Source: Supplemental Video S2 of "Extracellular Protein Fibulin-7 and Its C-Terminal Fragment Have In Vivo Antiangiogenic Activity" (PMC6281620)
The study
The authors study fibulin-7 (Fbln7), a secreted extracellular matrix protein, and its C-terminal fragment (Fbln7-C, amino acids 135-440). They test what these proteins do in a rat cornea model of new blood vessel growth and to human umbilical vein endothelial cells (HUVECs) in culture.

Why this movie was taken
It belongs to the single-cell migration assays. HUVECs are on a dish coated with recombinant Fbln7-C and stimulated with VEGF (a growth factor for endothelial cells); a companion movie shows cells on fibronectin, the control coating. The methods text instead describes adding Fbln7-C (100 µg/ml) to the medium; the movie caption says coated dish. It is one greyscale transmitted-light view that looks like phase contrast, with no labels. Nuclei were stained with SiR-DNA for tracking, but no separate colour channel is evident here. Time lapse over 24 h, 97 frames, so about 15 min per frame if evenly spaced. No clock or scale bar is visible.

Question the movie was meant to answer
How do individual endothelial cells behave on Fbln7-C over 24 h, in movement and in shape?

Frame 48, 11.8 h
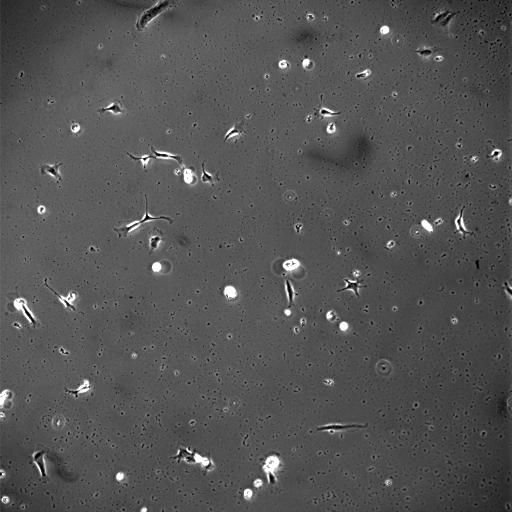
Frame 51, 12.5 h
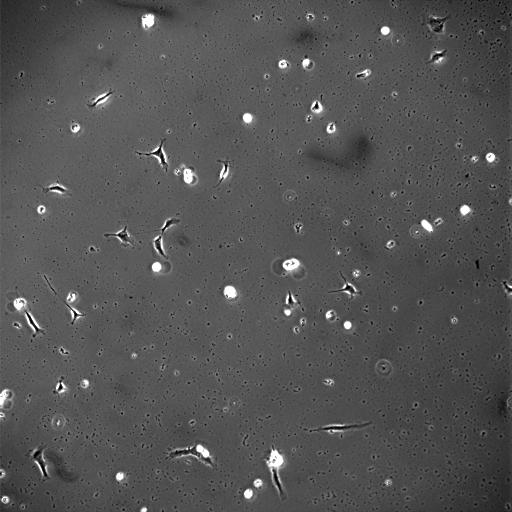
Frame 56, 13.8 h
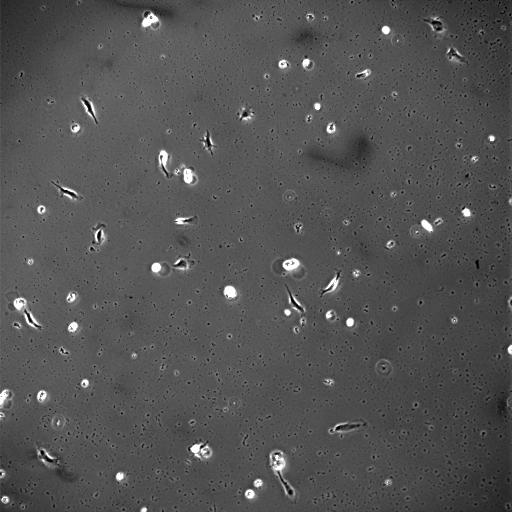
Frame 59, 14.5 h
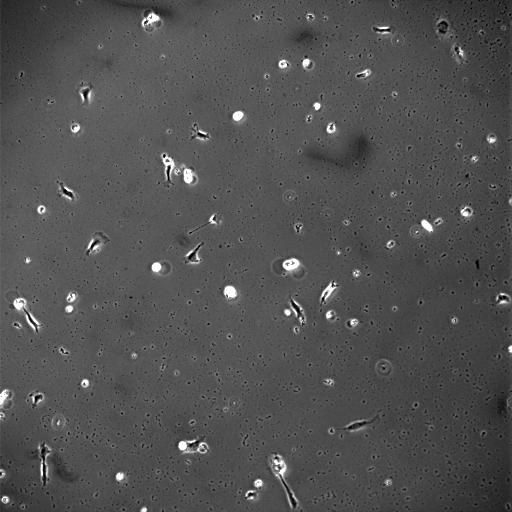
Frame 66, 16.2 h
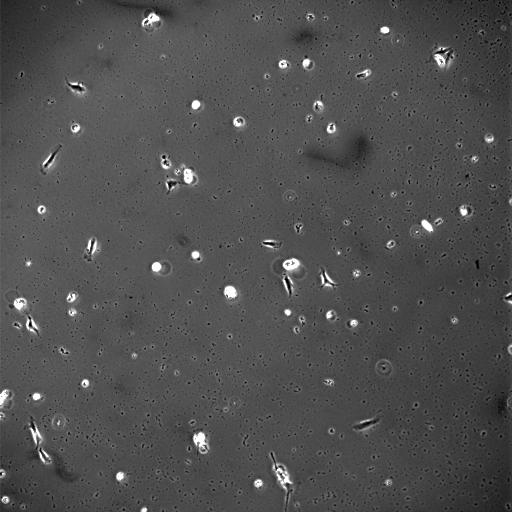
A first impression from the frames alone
A torn-off arm behaves like a small cytoplast: moves, contracts to a sphere, stays refractile for hours, then goes dark. The parent moves off, the thread parts, and the stranded arm shifts away along its old axis for about an hour while shortening. From about 13.8-14.2 h a small phase-bright speck sits at the fragment's last position and remains to about 18.5 h, then looks dark at 19.0 h and later. If it is the same object, an apparently nucleus-free piece kept contractility and an intact membrane for about five hours and then failed as whole rounded cells do. Motile enucleate fragments are known from other cell types; spontaneous production by endothelial cells on this matrix fragment is not covered by the background. Identity of speck and fragment, lack of nucleus, and active motion as opposed to elastic recoil are inferred.

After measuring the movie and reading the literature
Torn-off cell arm balls up, then darkens
In one event, a thin arm that came away from a blood-vessel lining cell moved outward, balled up and stayed bright for almost five hours before suddenly going dark; whether it crawled by itself after the break is likely but not proved.

What cannot be tested comes first: the movie has no DNA, membrane or viability signal, so lack of nucleus, active force and death are inferred, and there is one event.

An endothelial cell on the fibulin-7 fragment stretched a thin arm up and left while its body pulled the other way. The first reader suspected that the stranded piece moved, rounded and later failed, but was unsure it was one object. It is: the piece is visible in every frame, and the bright speck appears in the frame in which the elongated piece vanishes, 7 px away, at a site that had been clear.

The break came later than it looks. Background subtraction shows a faint thread to the parent until frame 52 and a gap from frame 53, with a fibre trailing the piece until frame 54. This weakens the crawling claim, including my own first version. While the thread held, the front moved outward against it. After the gap it made one clear advance while still elongated, 6.5 px at frames 54-55, and the sphere formed beyond the last position of the front at the gap; otherwise the rear caught up. Simple recoil toward a held tip does not explain the advance, but slip or drift might: the rounded parent jumped 18 px in one frame. I put active motion after separation at about 55%.

At frame 56 the piece was a sphere about 5 px wide. Brightness rose, fell by about a quarter over five frames, held from frame 62 to 75, then dropped from 1049 to 168 in one frame. This is not simply how whole cells go: only 6 of 24 whole-body sites lost half or more in one frame, and none as steeply. Membrane failure is plausible but untested.

The parent rounded in the same frame and darkened about 2.75 h earlier. There was no field-wide rounding; one pair cannot exclude chance.

On fibronectin, none of 14 detector hits repeats the sequence. One arm tip balled up and vanished, and another, on a thin thread, disappeared without leaving a body. No effect of the coating can be claimed.

The source paper neither describes nor plots fragments. Its Fig. 5D cell with long arms ending in large adhesions makes tearing plausible, which is inference. Blebbisomes are the nearest known case: an attached piece left on a tube that breaks, without a definable nucleus, motile and mortal. What is left as new is one possible example from a HUVEC, with rounding and darkening within about six hours instead of days of blebbing.

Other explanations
1) Passive: the rear recoils toward a held tip, plus slip or drift (about 30%). For: the rear moves most after the gap (43 to 65 px); loose bodies jump here (parent about 18 px, f56-57). Against: the front advances 6.5 px at f54-55 while elongated; recoil should not move the front outward.
2) Still tied by a fibre too thin to see (about 8%). For: a faint fibre persists behind the piece at f53-54. Against: the gap equals background from f53, and a tie to the parent would pull the other way.
3) Contains a nucleus (about 5%). For: DNA not visible in this file. Against: about 5 px sphere, thin arm, parent keeps the bulk.
4) Unrelated debris (under 2%): clean site, exact hand-over.
5) Field-wide event making parent and fragment round together: at f56 the parent is the only sustained new round body detected, out of 61 in 91 frames; not supported. Coincidence cannot be excluded with one pair.

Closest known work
Nearest opened: PMC11906356, blebbisomes. SAME: during retraction an attached portion stays joined by a thin membrane tube, the tube is severed, and a 5-20 µm body without a definable nucleus moves independently, is contractile and can die by loss of membrane integrity. DIFFERS: they bleb for 72-96 h; here, brief outward motion, rounding, darkening about 5 h later, and no blebbing resolvable at this scale. Sources named in the passages read are cancer lines, colon fibroblasts, cardiomyocytes and mouse embryonic fibroblasts. LEFT AS NEW: one possible example from a HUVEC.
PMC12341899 (opened): amoeba cytoplasts migrate; it relays that enucleated fibroblasts and endothelial cells migrate on 2D surfaces. Artificial enucleation, unlike here.
PMC7500557 (opened): mass-enucleated fibroblasts keep their mechanics. Artificial, not endothelial.
PMC5206284 (abstract only): model of motile lamellipodial fragments.
Memory leads, not opened: Albrecht-Buehler 1980, keratocyte fragments, glioma microplasts; PMC5839789 was tried and is not in the collection.

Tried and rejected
Rejected: pre-existing debris, frame drift, field-wide rounding at f56.
Withdrawn from my first version: break at f51 (now f53); piece wholly beyond old ground by f54 (its f54 rear, 49.0 px, is not beyond the earlier 50.3 px front); "many whole cells darken just as abruptly" (6 of 24).
Faulty control: the noise box in a check held moving cells (p99.9 = 165) and a static speck lay at 66-69 px in that kymograph; a check replaces it with clean boxes (maximum 13 and 17).
Pace: 5.5 px/frame (f51-55) is at the 75th percentile of whole-cell steps (median 3.4, n=159), but partly precedes the break, and whole-cell linking was capped at 20 px, so it is not evidence of crawling. Six literature queries gave no direct endothelial match.

